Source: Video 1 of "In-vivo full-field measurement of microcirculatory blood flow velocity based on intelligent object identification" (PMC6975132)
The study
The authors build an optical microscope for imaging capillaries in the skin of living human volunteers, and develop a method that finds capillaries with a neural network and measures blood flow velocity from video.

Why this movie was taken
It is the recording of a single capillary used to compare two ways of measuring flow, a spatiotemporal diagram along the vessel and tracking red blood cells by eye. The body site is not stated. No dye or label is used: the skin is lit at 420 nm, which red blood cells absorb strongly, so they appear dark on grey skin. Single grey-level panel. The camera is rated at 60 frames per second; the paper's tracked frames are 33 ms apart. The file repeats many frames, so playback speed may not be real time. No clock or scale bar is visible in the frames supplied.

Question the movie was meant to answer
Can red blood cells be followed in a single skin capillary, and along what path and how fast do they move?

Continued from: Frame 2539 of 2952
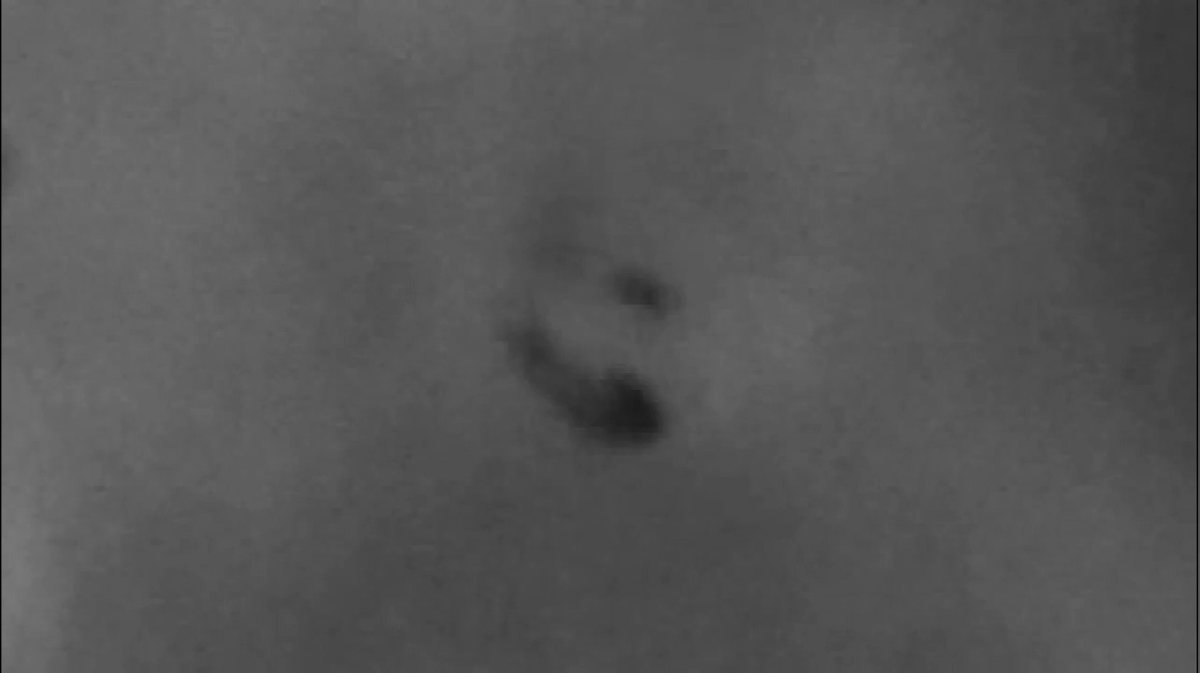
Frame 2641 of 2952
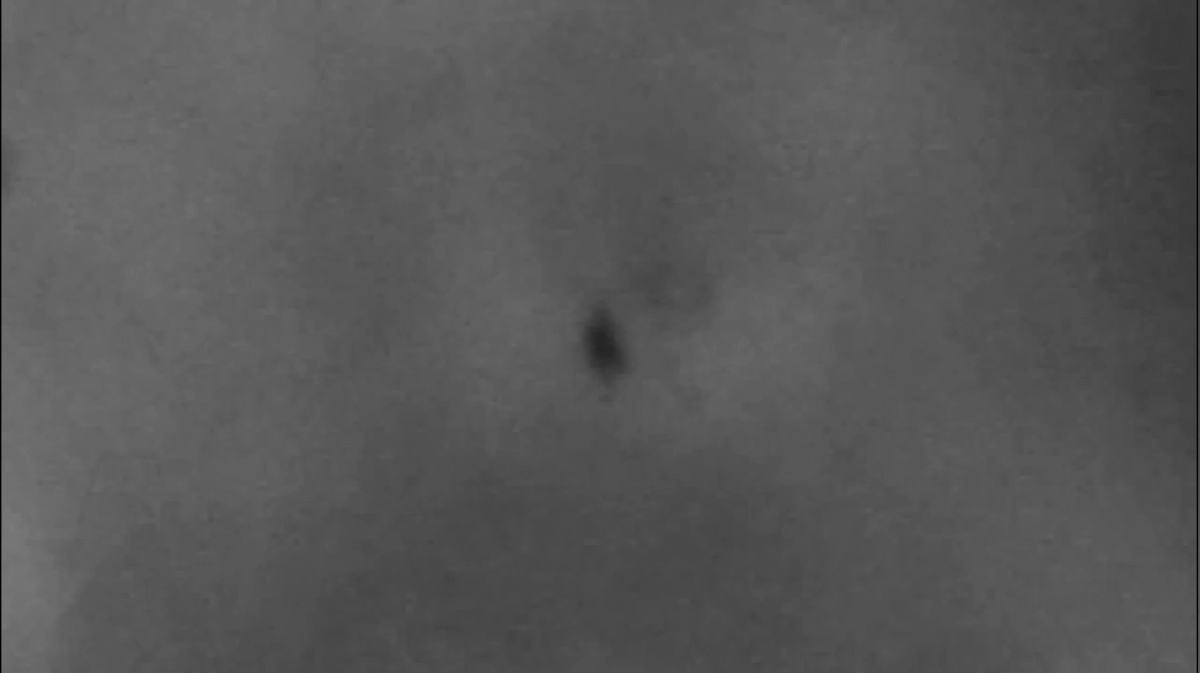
The capillary passes two long trains of red cells in succession, then shifts to short, spaced groups and nearly empties, so incoming supply appears to thin. The first train moves from the outer limb and bend into the longer limb and arch, while a paler train fills the outer limb behind it, continuous with the upstream patch. This pale train probably becomes the shorter, darker one at the bend and longer limb. Groups pale in the outer limb repeatedly seem to darken farther on, which favours depth and focus over cells joining, though crowding remains possible.

Later, cells at the bend probably become the rod in the longer limb, yet a faint outer-limb group seems not to move. One unbranched tube cannot easily hold one group still while the next advances, so a new group probably replaced it. That newcomer may be the compact group now in the longer limb. Faint haze remains at the far end, as expected for cells draining deeper; the clear outer limb and faint patch suggest a plasma gap follows.

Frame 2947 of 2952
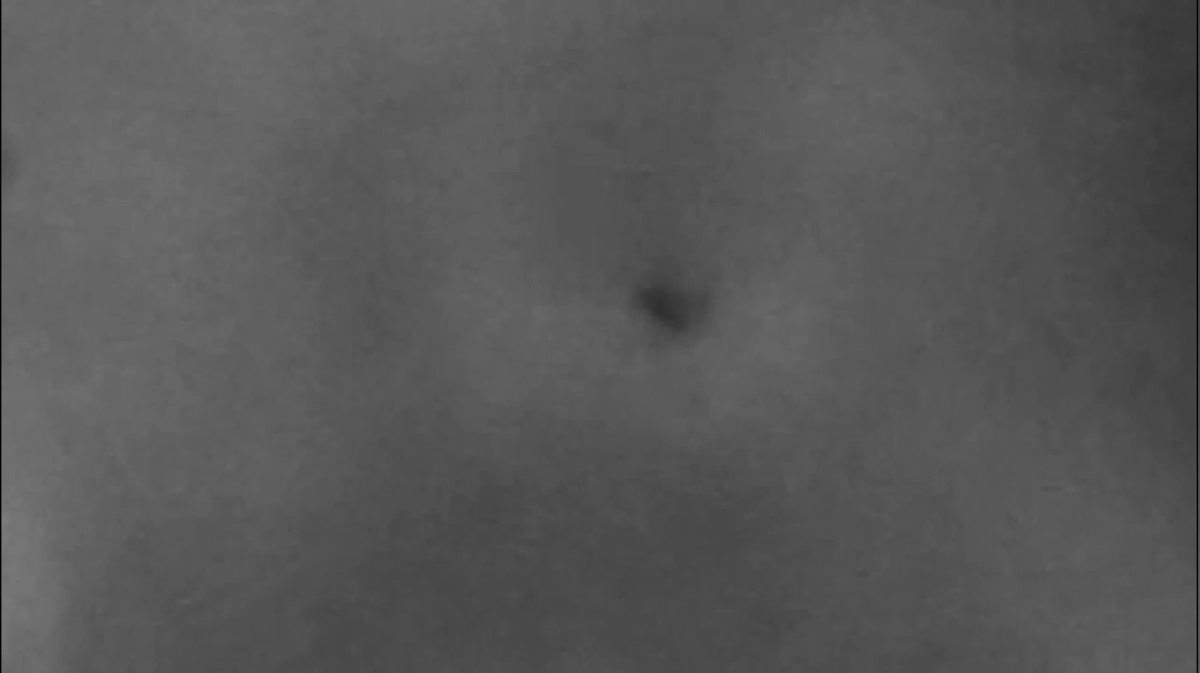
The capillary ends this interval nearly empty, after a clear spell and then many short groups and a few trains of red cells with plasma between them. The compact group in the longer limb rounds the arch and leaves, and the whole visible path, upstream patch included, stays clear for about six pictures. One faint group then crosses quickly, outer limb to far end in about four pictures. After that the patch darkens and a dense train fills the second bend and longer limb.

Spaced groups follow, often one in the outer limb and one in the longer limb. Flow slows once among them: both groups then take small, matching steps, before the pace recovers. A later paired view lasts long only because one picture is held for about 25 frames. A last dense train passes the bend, longer limb and arch, and the blurred group now at the far end is its rear, leaving toward the drain.

Cells cross from the outer limb to the far end in about 35 frames typically, and roughly 20 to 80 depending on pace, so similar patterns far apart are different cells. Groups look about twice as dark beyond the bend as in the outer limb, fitting depth and focus. Red cells can be followed along the whole route, with variable supply and variable speed; absolute velocity needs a scale and true timing.

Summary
This skin capillary carries red cells as trains separated by plasma, the usual way a narrow tube delivers oxygen to surrounding tissue. Haemoglobin absorption marks the cells; wall and plasma stay invisible. Cells probably rise from a deeper feed, run down the outer limb, round the second bend, climb the longer limb, cross the arch and probably descend into a deeper drain at the far end. The upstream patch darkens just before the outer limb fills, and the haze beyond the arch follows cells at the far end. The route stayed fixed while its contents changed: full along the visible path shortly before 427, nearly full at 1129 and 2299, and briefly clear several times, for longest between 2401 and 2539. Speed changed too: slow before 427, near 701–716, at 1651–1681 and near 1783, and several times faster at 736–757. Supply and speed showed no consistent link. Frame numbers serve as times because no clock is shown; several pictures are held for about 25 frames, which imitates pauses.

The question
Yes for path, partly for speed. Red cells can be followed, mostly as groups rather than proven single cells, along outer limb, second bend, longer limb, arch, far end. Successive pictures show this throughout the file, in groups and in the rears of departing trains (2299–2401). Only widely spaced views allow one group to be mistaken for another. Crossing from the outer limb to the far end takes about 35 frames typically, roughly 20 to 80 depending on pace. Without a scale and true frame timing, I cannot give absolute velocity; the deeper feed and drain also hide part of the path.

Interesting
1. Red-cell supply is intermittent, with long trains (2359) and clear spells (before 673, after 2641, and the long gap before 2539). I am confident of the gaps, but not of the longest one's length, since part is a held picture and some flow was probably unrecorded. Uneven division at branches, a white cell or a brief constriction could each produce gaps; white cells are known to do so in capillaries (PMC5871877). Imaging upstream branches, with labelled plasma and white cells in an animal model, would separate these.

2. Flow slows and recovers (701–757, 1633–1701), with groups along the tube changing pace together. I am fairly confident, because the pictures differ throughout these spells, though their true spacing is unknown. The heartbeat modulates red-cell speed in nailfold capillaries (PMC5643323), but these slow spells showed no clear regular rhythm; arteriolar tone or a passing obstruction remain possible. Timestamped video with a pulse recording, compared across neighbouring capillaries, would test it.

3. Groups become about twice as dark on passing the second bend, and their steps look shorter beyond it than in the outer limb. One group also seemed to lag there (2329–2359), but lagging is not special to the bend overall. A tilt in depth and sharper focus are most likely; crowding is unproven. Focal stacks and faster imaging could map the bend and resolve cell spacing.

